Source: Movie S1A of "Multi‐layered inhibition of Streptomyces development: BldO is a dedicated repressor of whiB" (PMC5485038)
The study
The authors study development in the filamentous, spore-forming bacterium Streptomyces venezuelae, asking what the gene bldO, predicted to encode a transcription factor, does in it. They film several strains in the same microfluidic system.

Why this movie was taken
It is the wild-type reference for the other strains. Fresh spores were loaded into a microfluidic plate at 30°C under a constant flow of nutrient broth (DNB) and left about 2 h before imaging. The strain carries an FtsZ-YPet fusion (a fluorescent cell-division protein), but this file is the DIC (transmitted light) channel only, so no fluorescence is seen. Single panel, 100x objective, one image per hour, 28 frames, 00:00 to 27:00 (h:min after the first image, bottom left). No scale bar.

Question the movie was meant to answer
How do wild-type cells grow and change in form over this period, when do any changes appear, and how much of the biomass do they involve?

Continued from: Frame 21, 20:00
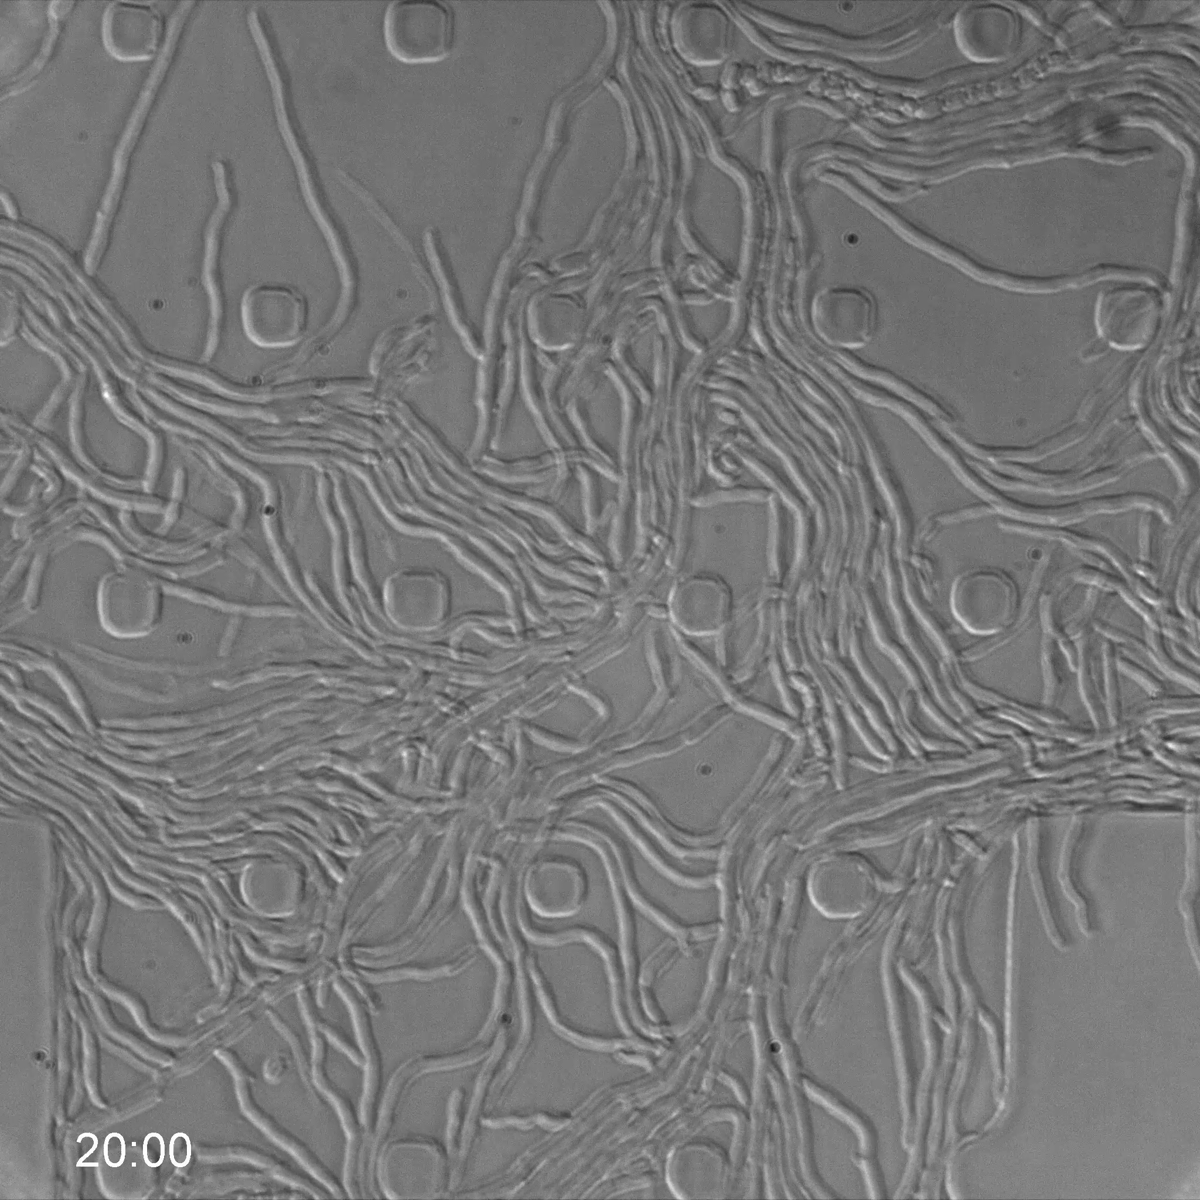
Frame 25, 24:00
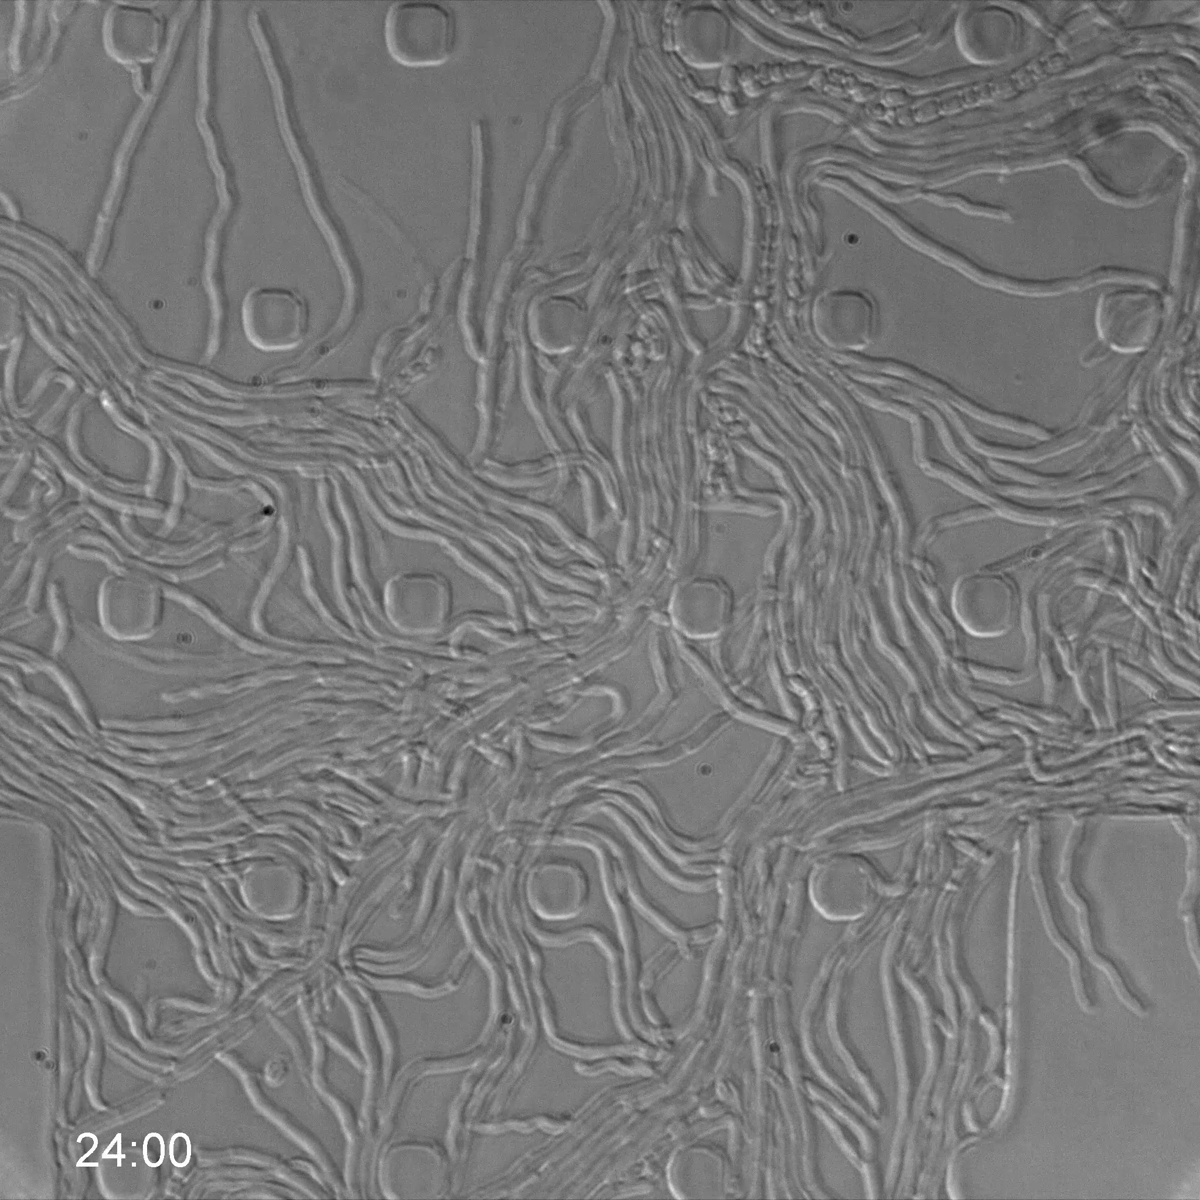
Sporulation is spreading hypha by hypha while most of the mycelium still grows. The upper right strand is now a row of short, regularly spaced compartments, and two filaments in the upper central trunk, beaded at 20:00, read as clear rows by 22:00. The curled hyphae beside the central bundle give way to clustered rounded bodies by 24:00. A similar cluster forms near the upper central post by 22:00, where the FtsZ-YPet images of this field show a curved ladder at 20:00, and another previously laddered filament turns beaded at the upper edge from about 23:00. Rings arranged in ladders become fewer by 24:00, probably as rings disassemble when septa are finished.

Not every ladder leads to spores. A filament left of the upper central post had a ladder at 20:00, but its FtsZ-YPet turned diffuse by 21:00–22:00 and the filament thinned and faded by 24:00, so it probably died before septation.

Conversion is patchy, so it is probably decided locally rather than by a chamber-wide signal. New branches cross the upper right gap, hyphae descend further beside the lower right edge, and the once-slow upper left hypha now extends beyond the view. Its stalled neighbour remains smooth, without a ladder, after eight hours, so arrest is likelier than imminent sporulation.

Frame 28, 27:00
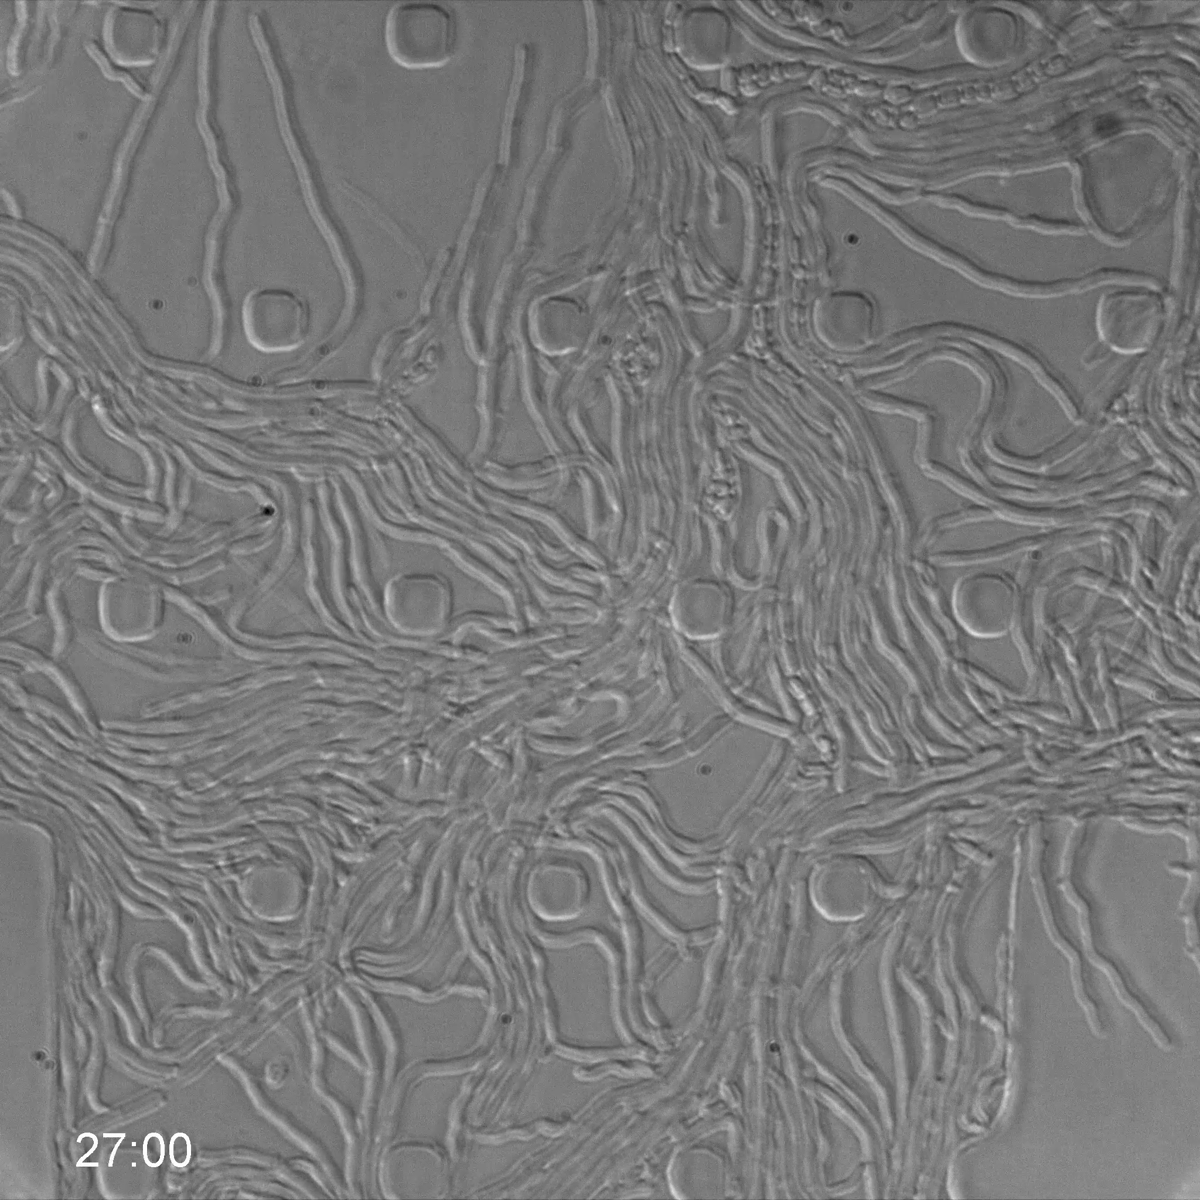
Sporulation is advancing inside individual filaments, and new filaments are still entering it, while most of the mycelium stays vegetative. The chain along the upper right trunk largely keeps its place as a row of compartments. At its end, one body swings away from its partner at 25:00, probably because the septum between them has split. The parallel rows in the upper central trunk and the rounded clusters persist without obvious spread. In the FtsZ-YPet images of this field, a fresh ladder assembles between 25:00 and 27:00 in a still-smooth filament higher in the central trunk, so commitment is staggered over many hours. DIC cannot show whether most septa are complete, and no spores are clearly dispersed.

Growth continues alongside: a branch crosses the upper right gap to meet the looped hypha, and the lower right pair lengthens. The bundle just below that gap bows into an S between 25:00 and 26:00, probably because tips blocked by the right-hand mat push their filaments backward. Buckling is therefore real here, but it leaves filaments smooth in DIC, unlike the chains.

The stalled upper hypha still bears no ladder. By the end, wild type has shown hours of lag, rapid branching, FtsZ ladders from about 14:00 and visible chains from 17:00, involving only a small minority of biomass.

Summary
*Streptomyces venezuelae* grows by adding wall at hyphal tips. Side branches multiply those tips, and some filaments are later divided into spores. At 00:00 a few compact founders, probably swollen spores, lay in the chamber. After a lag, the open-chamber group put out projections by 04:00 that were clearly germ tubes by 05:00. Long hyphae bore side branches by 08:00, a founder at a post germinated by 10:00, about six hours behind the first, and another pair never grew out.

Branching, with hyphae entering from outside, covered nearly half of the open chamber by 12:00 and built dense parallel mats by 16:00. The FtsZ-YPet images of this same field show only scattered rings at 12:00, then ladders in a few filaments from 14:00. In DIC the first laddered filament became a zigzag of compartments by 17:00, others were beaded by 18:00–20:00, and rounded clusters followed at 22:00–24:00. New ladders still formed at 25:00–27:00, while neighbouring hyphae grew.

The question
The movie answers most of it when paired with its FtsZ-YPet channel. Wild type spends about 14 h on the clock in lag, outgrowth and branching. Ladders appear from 14:00, and cell shape changes about three to four hours later, from 17:00. The 09:00 image shows no growth and is probably a repeat, so later times may be about an hour high; add about 2 h for time since loading. In other work, wild type in a richer medium carried ladders at 12 h and mature spores at 21 h (PMC6428758).

The change involves a small minority: at 19:00 about a fifth of detected rings lie in ladders, and less of the hyphal length, though overlapping mats blur this count. Complete septa and mature spores are not confirmed, and no dispersal is clear. One field gives no measure of variation. This movie alone says nothing about what BldO does, but in the paper's *bldO* mutant movie rounded spores fill much of the colony by 13:00, so wild type is later and far more sparing.

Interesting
Coiling followed, rather than preceded, the switch. The arched hypha beside the central bundle bore a ladder at 15:00 while smooth, broke up at 18:00, curled by 19:00 and was a cluster of rounded bodies by 24:00. Confidence is high for the order; whether septation causes the curling is a guess. Other bundles buckle without becoming chains. Imaging every few minutes with a membrane dye would show whether septa act as hinges.

The upper left hypha barely advanced from 16:00 to 27:00 and carried only isolated rings, while its once-slow neighbour grew out of view. Stopping therefore need not mean imminent sporulation. The arrest is clear; its cause is unknown. DivIVA imaging and a viability dye would distinguish tip loss, quiescence and death.

Some filaments die. One beside that stalled hypha lost its FtsZ-YPet signal by about 15:00 and shrank to a faint line by 20:00. Another, left of the upper central post, had a ladder at 20:00 that turned diffuse before the filament faded by 24:00, an apparently failed sporulation. Confidence is moderate to high for lost contents and low for any benefit to neighbours. Membrane-integrity dyes and labelled-nutrient tracing would test both.

